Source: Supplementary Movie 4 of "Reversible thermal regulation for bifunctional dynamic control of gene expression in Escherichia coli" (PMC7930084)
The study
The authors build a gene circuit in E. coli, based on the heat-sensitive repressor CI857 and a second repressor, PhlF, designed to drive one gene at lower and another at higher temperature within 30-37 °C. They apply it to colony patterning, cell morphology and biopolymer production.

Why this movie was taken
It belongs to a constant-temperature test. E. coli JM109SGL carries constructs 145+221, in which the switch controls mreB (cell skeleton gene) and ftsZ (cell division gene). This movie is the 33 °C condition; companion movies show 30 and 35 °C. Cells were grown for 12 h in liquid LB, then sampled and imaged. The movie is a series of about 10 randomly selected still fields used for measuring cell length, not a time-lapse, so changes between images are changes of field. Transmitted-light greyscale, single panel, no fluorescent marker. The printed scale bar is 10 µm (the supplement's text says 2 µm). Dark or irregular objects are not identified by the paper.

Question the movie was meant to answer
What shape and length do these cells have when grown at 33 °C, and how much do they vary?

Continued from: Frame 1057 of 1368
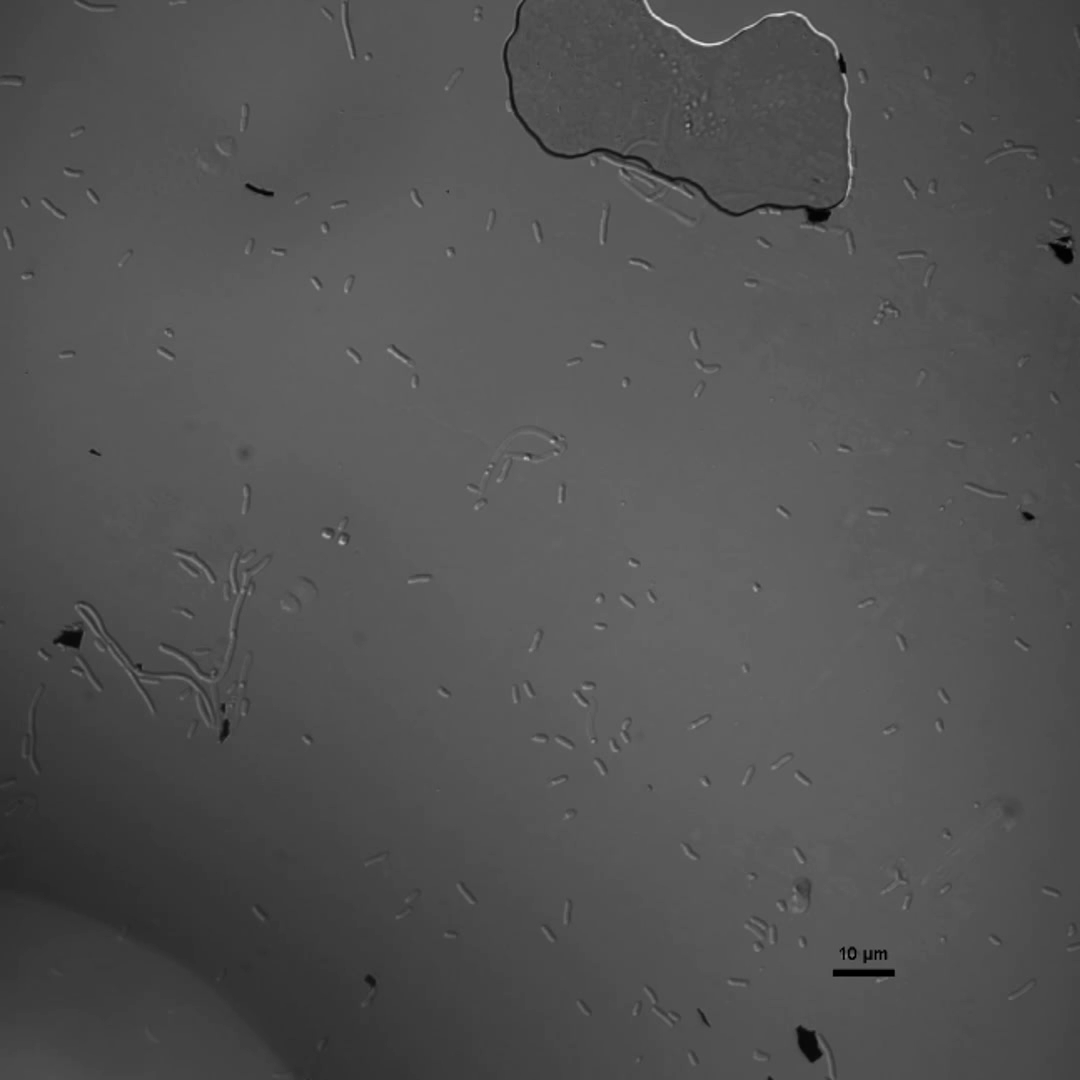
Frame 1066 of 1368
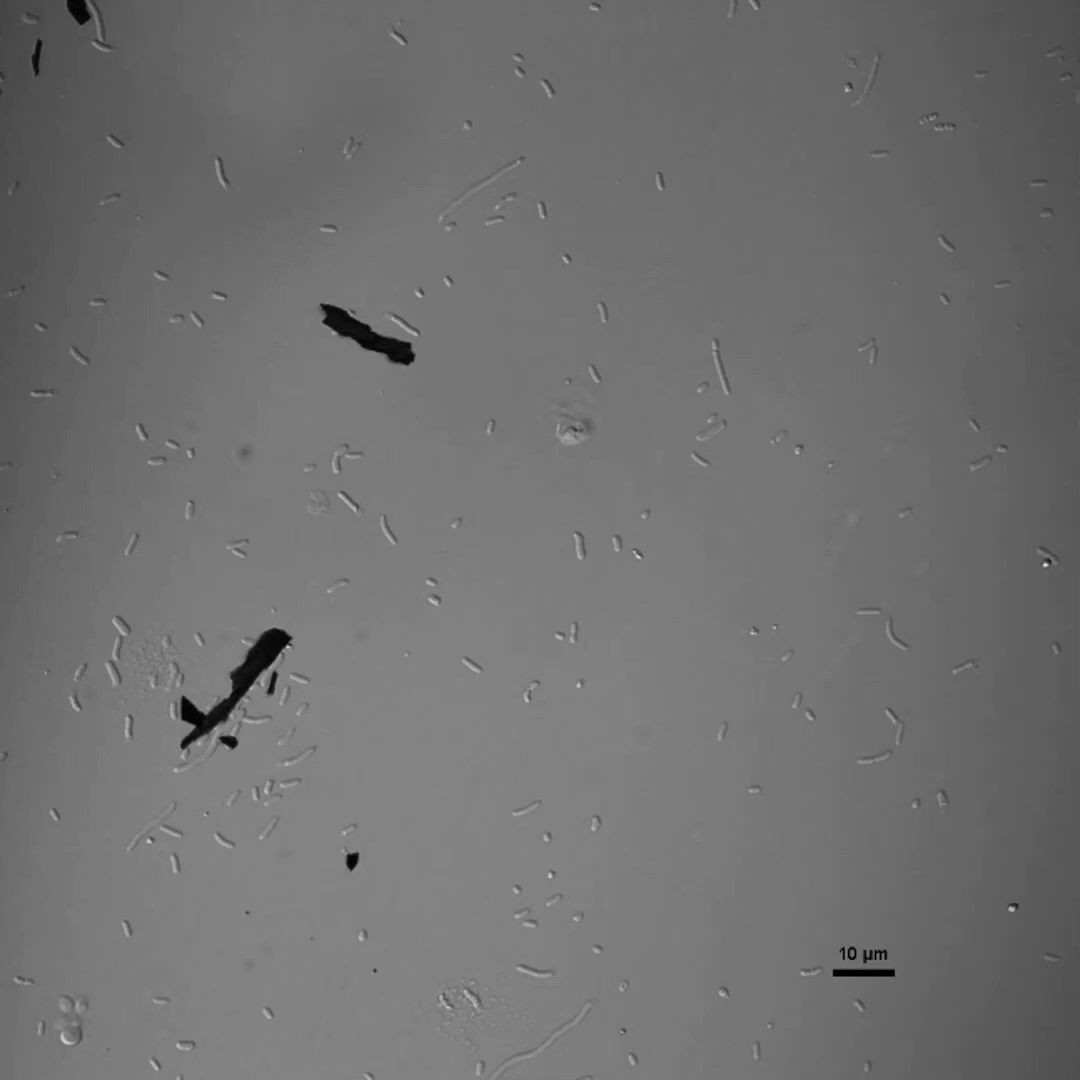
Most E. coli in this 33 °C field still complete division, while a few keep elongating. It is not an independent sample: thin strips along one edge repeat cells from the last field and from the one before it, so these are neighbouring views of one preparation, and none of the repeated cells has grown or split. Well over a hundred rods are mostly about 2-4 µm by the printed bar. One filament is about 17 µm, and another runs at least 20 µm before leaving the field.

These two lie far apart among short cells, so failed division is not confined to tangles like the last one. That favours cell-to-cell differences in MreB-FtsZ balance, though related cells could have separated during mounting. Neither shows a clear constriction, but both lie along the low-contrast diagonal, where a septum would be hard to see.

Two bent forms, about 10-15 µm along their paths, look segmented at their bends. They may be cells still attached after division, or touching by chance, so their full length should not be counted as one cell. Granular patches beside some rods could be contents of lysed cells or medium residue.

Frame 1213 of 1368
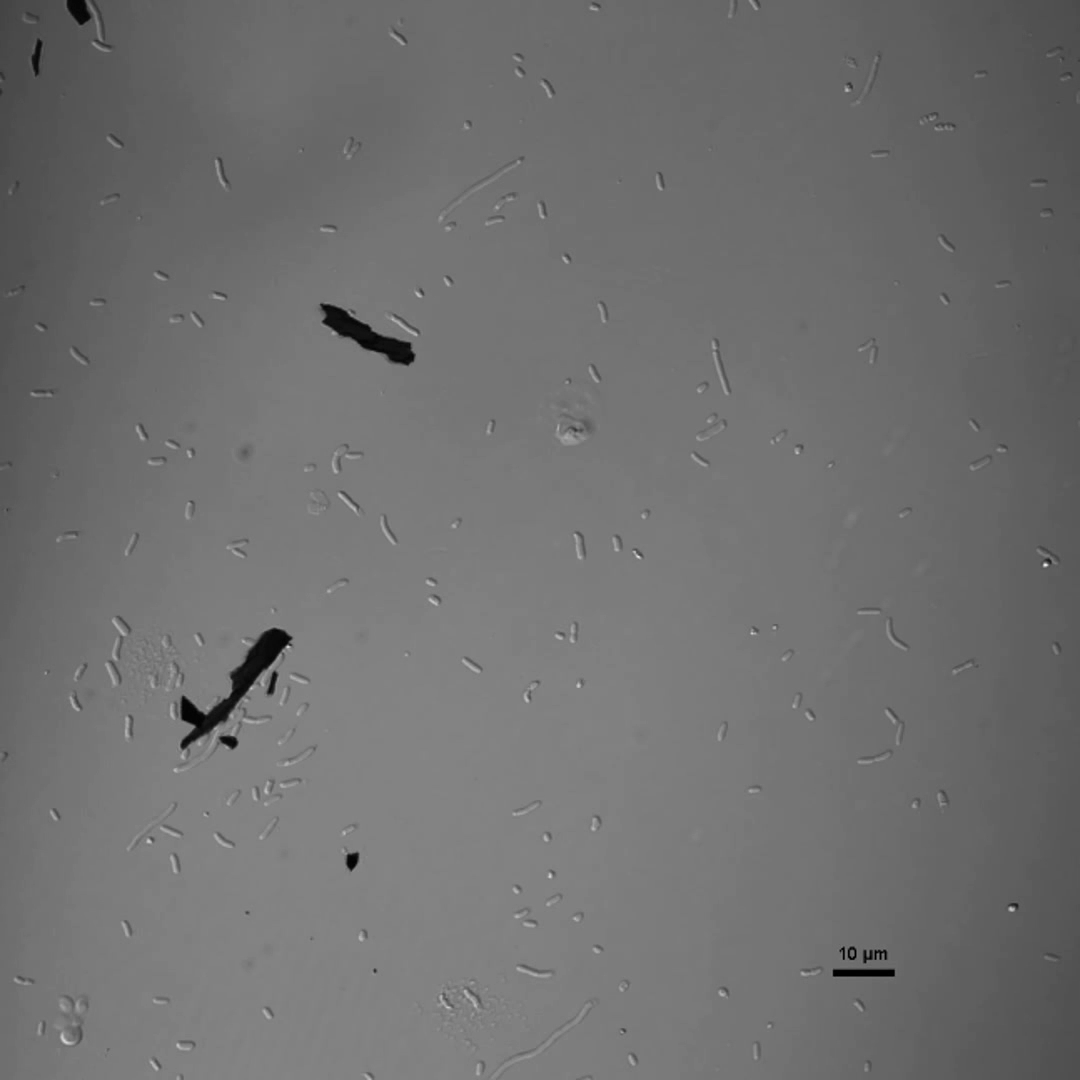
The bacteria show no growth, division or movement here, because this is the same still field of the 33 °C culture and every cell keeps its place and length.

The two bent forms keep their breaks as the compressed image sharpens, so they are probably rows of separate cells and not filaments. One is a straight rod of about 3.5 µm beside a curved cell of about 6 µm. The other is two rods of about 3 and 4 µm, then a cell of about 5.5 µm with a notch near its middle, consistent with a division site. Their end-to-end order fits sister cells that divided without drifting apart, although chance contact remains possible.

The two long filaments still show no clear constriction. Fine grains around the rods near the longer one now look more widely scattered, but only because detail has sharpened, so this is not lysis in progress.

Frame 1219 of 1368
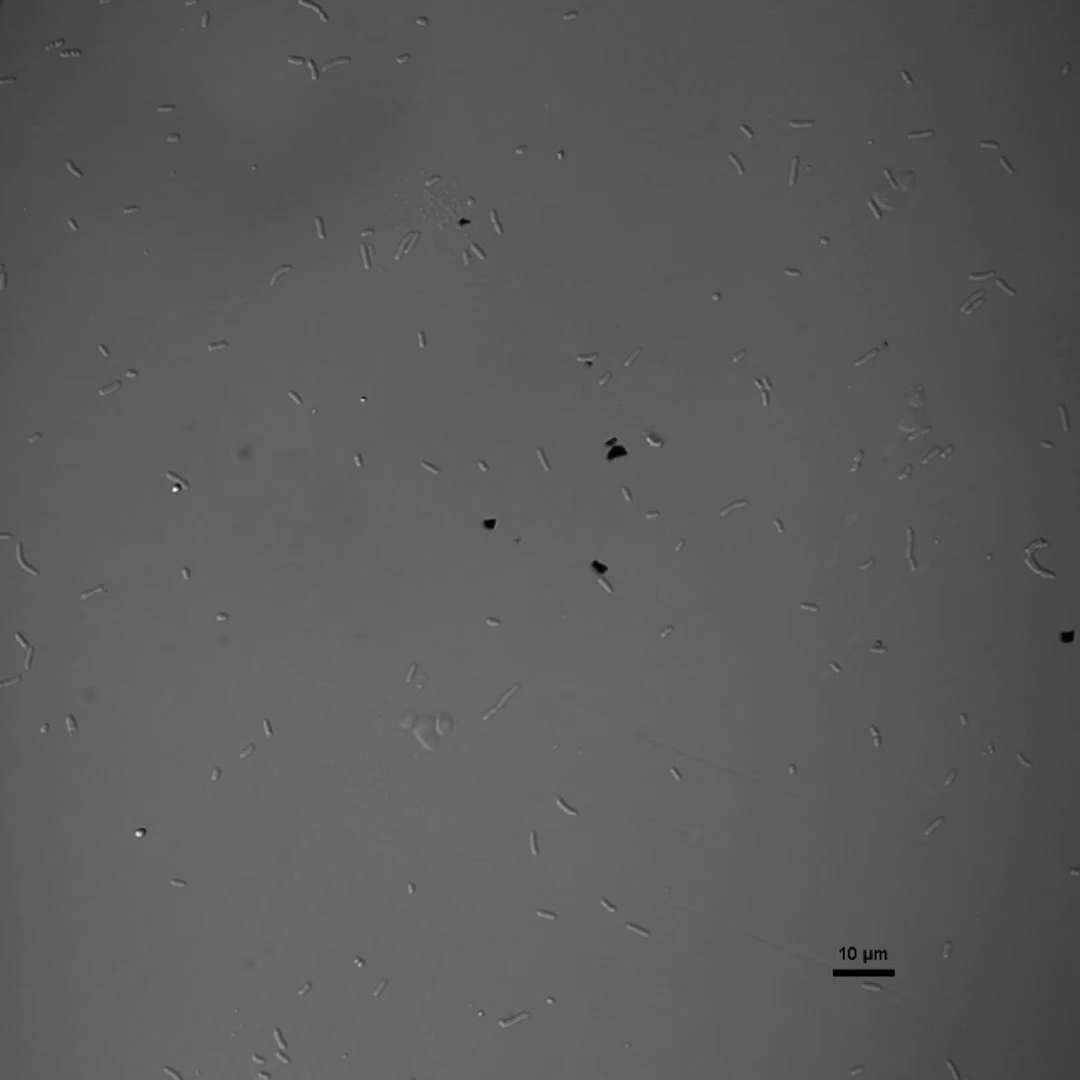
Most E. coli here again divide normally, but this too is an adjoining part of the same preparation, sharing about a fifth of the field with the last one. The separated rows of bent cells, the curved cell of about 6 µm and their neighbours reappear in the same arrangement, so these cells are settled and would be counted twice if the fields were pooled.

Outside the shared strip, most rods are about 2-4 µm by the printed bar, and the clearest long cell is about 8 µm. No filament near 20 µm appears, although two lay in the neighbouring field, so failed septation varies over short distances, probably reflecting uneven MreB-FtsZ balance and chance settling. A C-shaped form, about 9-10 µm along its arc, has an uneven outline and a gap at its bend; it could be an abnormal elongated cell, but is more likely two touching cells. Pale, lobed bodies could be swollen, wall-damaged cells, but bubbles or residue are equally plausible.

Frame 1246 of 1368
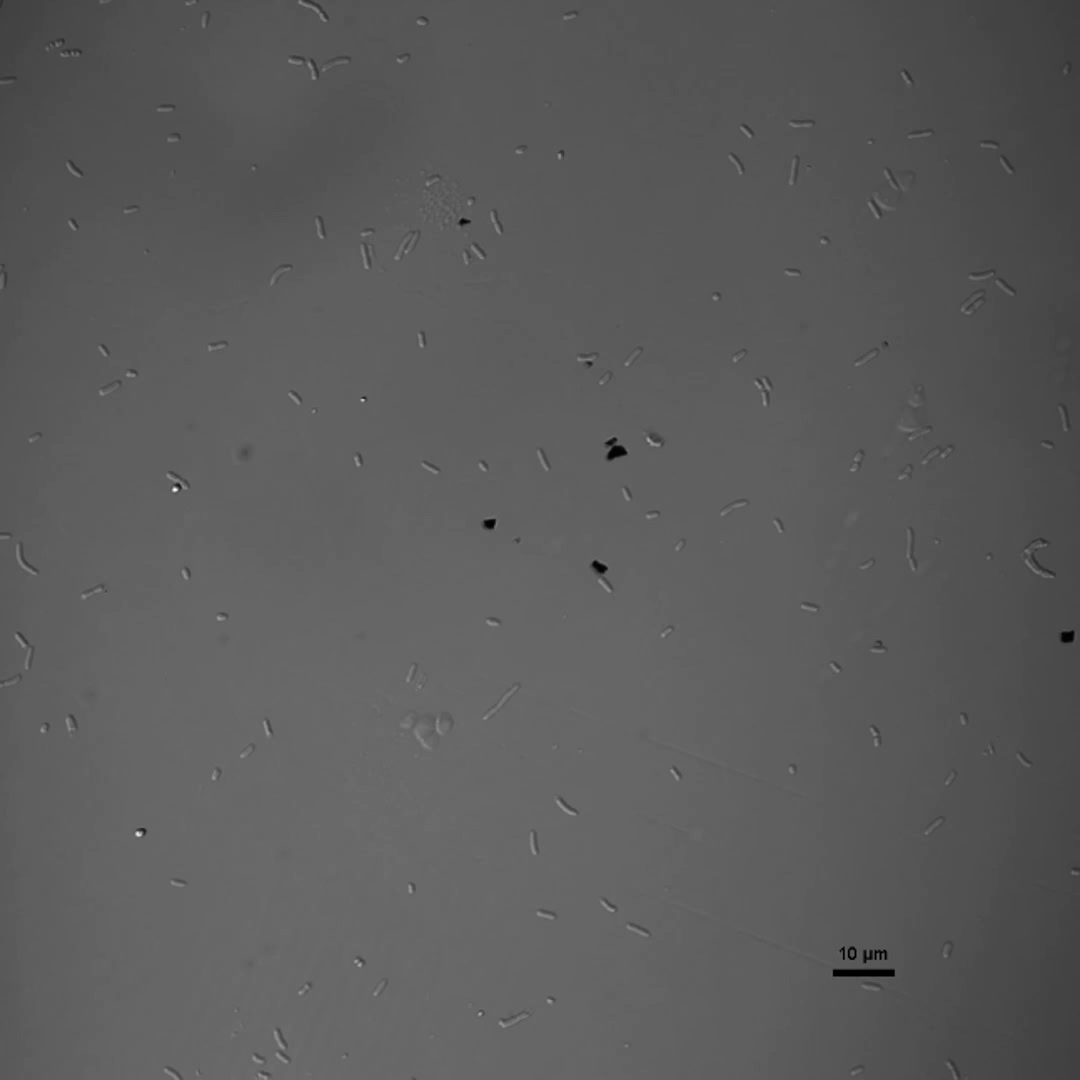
The bacteria show no growth, division or movement here, because this is the same still field of the 33 °C culture and every cell keeps its place and length.

The clearest long rod, about 8 µm, shows no deep constriction but has a slight narrowing about a third of the way from one end, which could be an early, off-centre division site or a gentle bend; it lies along the low-contrast diagonal, so this stays uncertain. The C-shaped form keeps a gap at its bend as the compressed image sharpens, separating arms of about 4 and 6 µm, so it is more likely two touching cells than one misshapen cell and should not be counted as a single long one.

Several faint lines have become clearer among the cells. They are thinner than the rods, nearly straight, roughly parallel and carry no dense spots, so they are more likely marks on the glass or mount than emptied filaments, and should stay out of the length distribution. They differ from the curved, spotted pale threads in two earlier fields, so they do not by themselves count against those being dead filaments.

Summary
E. coli length reflects the balance between wall elongation, which MreB helps organise along the side wall, and division, which FtsZ starts at midcell. The switch uses heat-sensitive CI857 and PhlF to shift that balance with temperature. Nine still fields of a 12 h, 33 °C culture appear, changing at about frames 154, 307, 457, 610, 763, 913, 1066 and 1219, so no growth or division was seen happening. In every field most cells are short rods of about 2-5 µm, some with midcell notches, so division still works in most. A tail of 6-13 µm cells grades into forms of about 17-30 µm, seen in the fields of frames 1, 307, 457, 913 and 1066. Some, as at frames 307 and 1066, show no clear constriction; others carry a dense spot or narrowing (frames 151, 607 and 1057) and may be dividing late or be cells joined end to end. The clearest is about as wide as the short rods, which suggests that side-wall control persists while septation lags. Uneven circuit output could explain the mixture, but neither protein is visible.

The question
At 33 °C these cells are mainly straight or gently curved short rods, mostly 2-4 µm by the printed bar, with a median near 3 µm in each well-populated field and a long-tailed distribution. Frames 754 and 1246 show the short-rod majority; frames 307 and 1057 show the filaments. The movie answers the question partly. Shape and spread are clear, but low-contrast and overlapping cells are uncertain. The fields are not all independent: 307 and 457 share a strip, and 1066 shares strips with 763, 913 and 1219, so those four form one patch of the preparation and risk double counting. The printed 10 µm bar gives plausible E. coli sizes; the text's 2 µm would make most rods under 1 µm. The companion movies show mostly rounded cells at 30 °C, and at 35 °C filaments of 60 µm or more beside shorter rods, so 33 °C is the rod-shaped middle of a temperature series. Without a strain lacking the circuit, the images cannot show that the switch causes these lengths.

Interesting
First, filaments coexist with short rods and cluster in one field (frame 1057). This could mean heritable MreB-FtsZ imbalance, plasmid variation, or tangling during mounting; the rare long cells resemble a mild form of the 35 °C state. Coexistence is well supported; the cause is not. Microcolony time-lapse with tagged FtsZ and a circuit reporter, plus regrowth of isolated filaments, would test it.

Second, the smooth filament at frame 307 keeps the width of nearby short rods, suggesting that division fails before wall control does. In other work strong MreB overproduction widens E. coli (PMC7029139), so a shortage of FtsZ activity is the simpler reading. Confidence is moderate, since thin septa could be missed and other long forms may be late in division. Membrane, DNA and FtsZ labels would show whether rings are absent or assembled but inactive; restoring FtsZ should rescue division if it is limiting.

Third, pale, curved thread-like forms with dense spots (frames 874 and 1057) may be emptied filaments, hinting that failed division sometimes precedes death. Similar spotted threads accompany long filaments in the 35 °C movie, and FtsZ-starved filaments lose membrane integrity in other work (PMC5061873). Confidence is low to moderate: touching pale cells remain possible, and the straight, spotless lines at frame 1246 are probably marks on the glass. Membrane and viability dyes, followed by time-lapse, would distinguish these.

